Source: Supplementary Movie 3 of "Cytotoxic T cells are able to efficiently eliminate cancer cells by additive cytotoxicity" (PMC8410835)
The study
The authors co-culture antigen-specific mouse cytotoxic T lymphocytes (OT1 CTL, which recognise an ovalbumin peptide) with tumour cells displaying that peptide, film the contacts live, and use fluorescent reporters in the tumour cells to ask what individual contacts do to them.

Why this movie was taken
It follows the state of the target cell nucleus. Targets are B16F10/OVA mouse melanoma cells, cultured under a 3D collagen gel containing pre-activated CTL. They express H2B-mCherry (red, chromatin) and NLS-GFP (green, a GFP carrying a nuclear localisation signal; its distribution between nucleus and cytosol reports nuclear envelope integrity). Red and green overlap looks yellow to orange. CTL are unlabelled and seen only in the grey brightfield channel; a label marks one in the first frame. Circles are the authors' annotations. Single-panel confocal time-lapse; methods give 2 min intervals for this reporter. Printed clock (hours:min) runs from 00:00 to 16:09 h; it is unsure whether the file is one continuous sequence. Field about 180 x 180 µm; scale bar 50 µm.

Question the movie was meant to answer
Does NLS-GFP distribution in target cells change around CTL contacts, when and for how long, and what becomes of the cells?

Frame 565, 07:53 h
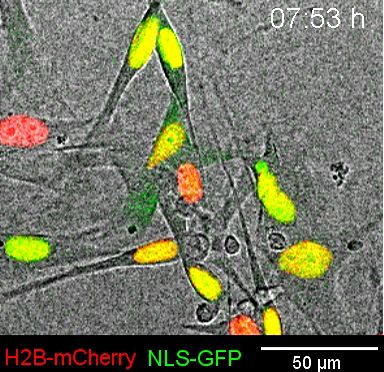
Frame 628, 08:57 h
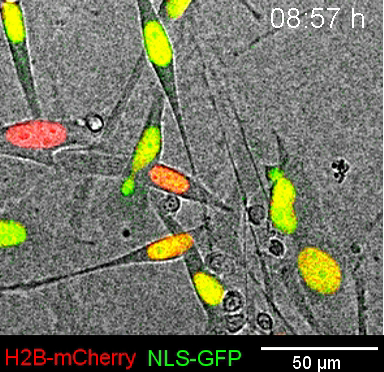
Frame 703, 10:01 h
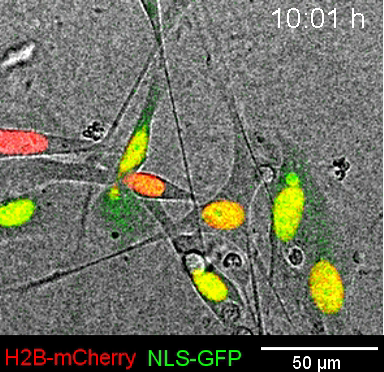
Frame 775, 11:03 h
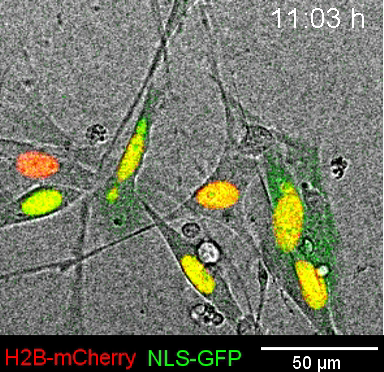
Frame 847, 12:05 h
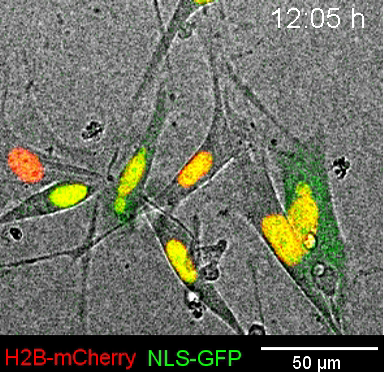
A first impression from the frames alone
A rounded reporter-free body stays with the doomed target for hours, ends on its nucleus, and may be an internalised or embedded CTL. Seen: a small round dark body sits near the non-bulged end of this nucleus by about 07:53 to 08:25 and is found at almost the same place at 08:57, 09:19, 09:51, 10:01 and 10:23. When the cell floods with NLS-GFP (10:43) the body lies within the GFP-filled outline. From 11:03 to 12:07 it is a small refractile ring at the nuclear flank, with a second round body below it. At 12:39 a ring lies on the nucleus, minutes before collapse. After death, a dark bead and a crescent-shaped body remain nearby for hours. Known: pre-activated CTL usually migrate or detach, while cell-in-cell structures form when one cell enters another. Inference: one or two CTL, or their remains, may have been held in or under the target, moving with it and loading its nucleus, and then been released at death. The notes treat these bodies as separate brief contacts. Identity across gaps is not proven and a 2D view cannot tell inside from above.

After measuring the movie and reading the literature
Probable dead T cell remnant beneath doomed melanoma cell
In one melanoma cell in one movie, a small body that stays alongside for about five hours is most likely the shrunken remnant of a killer T cell that the melanoma cell and its nucleus slid across; whether it was swallowed could not be tested, and nothing links it to the cell's death.

What cannot be settled comes first. This is one target in one movie. Inside versus above or below, engulfment and CTL death need a membrane label with z-stacks, a pH probe and a death marker; none exists here.

The persistent body is real. A compact body about 6 µm across is followed from 07:53 until just before the target collapses at 12:47, with one short link (761-777) made by eye, and its remains lie beside the surviving neighbour for hours. It is not a run of separate brief contacts.

Its origin is visible. From about 06:09 a CTL some 12 µm wide crept along both targets; around 07:20-07:35 it became granular, then shrank in place to the compact body with two or three beads. That it died is inference; a CTL leaving a fragment behind is not excluded.

Until about 10:40 the body kept station with the target nucleus, 18.6-21.2 µm from its centroid, while both moved about 10 µm and fixed debris about 2 µm. It was attached or confined. At the 10:43 flood the NLS-GFP over it was 0.62-0.67 of the surround, so it displaced some cytosol. Both facts also fit enclosure.

From about 11:05 the body looked bright with a dark rim and stayed within about 2 µm, while the nuclear centroid shifted about 10 µm across it. The late 'ring on the nucleus' is the nucleus arriving. Now 2 of 2 bodies show no GFP hole (1.17-1.41), whereas 2 of 2 live CTL give 0.10 and 0.23. Scatter is large and blank cytosol ranged from 0.93 to 1.45, so this shows only the lack of a CTL-like hole. Chromatin signal is partly saturated and reads 0.73-0.82 after brightfield subtraction; a shallow dent remains possible. The bead began outside the cells and was drawn in by about 17 µm.

Nothing ties the body to damage. At the one leak measured, another CTL sat at the opposite end of the nucleus; a new CTL reached the nuclear flank at 883-887, just before collapse at 889. That is timing, not cause.

I favour a CTL remnant stuck at the target surface and slid over (about 60%), with uptake by a melanoma cell as main rival (about 28%). The parts of the source paper I opened, including Fig. 2 and Supplementary Fig. 3, do not mention it. Killer cells dying inside tumour cells (PMC3824662) and dead-cell uptake (PMC6796833) are known. Three other movies, coarsely sampled, gave no test.

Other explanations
1. Non-professional phagocytosis of the remnant by the target or its neighbour, about 28%. For: co-movement, GFP deficit at 743-757, inward pull of the bead (~17 µm), contrast inversion at 761-777. Against: no GFP hole afterwards at 2 of 2 bodies; 2 of 2 left behind at collapse. A small vacuole out of focus would look the same.
2. Live CTL held inside the target (emperipolesis, entosis), about 4%. Against: about half a CTL's width, immobile, with breakdown seen beforehand.
3. Different CTL arriving and leaving in turn, about 4%. Against: tracked in every kept frame apart from the eye-linked 761-777.
4. Optical artefact or vacuole, about 4%. Against: it persists outside the cell after release.
Separate claim, that the body loads the nucleus and causes leakage or death, about 5%. Against: in the 1 leak measured (10:43) another CTL lay at the bulge pole, opposite the body (0.10); a fresh CTL touched the nuclear flank at 883-887 before collapse at 889. Timing only; cause is untested for these CTL too.

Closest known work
Nearest, PMC3824662 (opened by passages): immune killer cells internalised by tumour cells die by granzyme B-dependent apoptosis (emperitosis). Same: a killer cell perishing with a tumour cell. Differs: internalisation is shown there, not here.
PMC6796833 (opened): non-professional cells pull in and engulf dead cells. Same: inward pull. Differs: labelled dead cells, lysosome marker, fibroblast-type lines.
PMC6695441 (opened by passages): dead-cell uptake in 21 normal tissue lines; its introduction covers cancer cells.
PMC9489212 (opened by passages): T cells induce tumour-in-tumour structures in B16F10; the inner cell is a tumour cell.
PMC7864402, PMC7648987: search results only.
Left as new: only one timed record of a likely CTL remnant kept beside a repeatedly hit melanoma cell and left behind at its death; no new mechanism.

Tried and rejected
The first body track was seeded about 20 px off and followed the neighbour's nucleus; replaced in a check. The first GFP-hole estimate did not exclude clipped pixels; repeated with unclipped pixels, live-CTL and blank-cytosol controls. One of three blank spots read 1.45 (sd 0.29), so small excesses above 1 are not interpreted. Automatic segmentation merges the two nuclei from about 800 to 880, so only values before and after are used. Searches for engulfment of T cells by tumour cells gave no exact match.

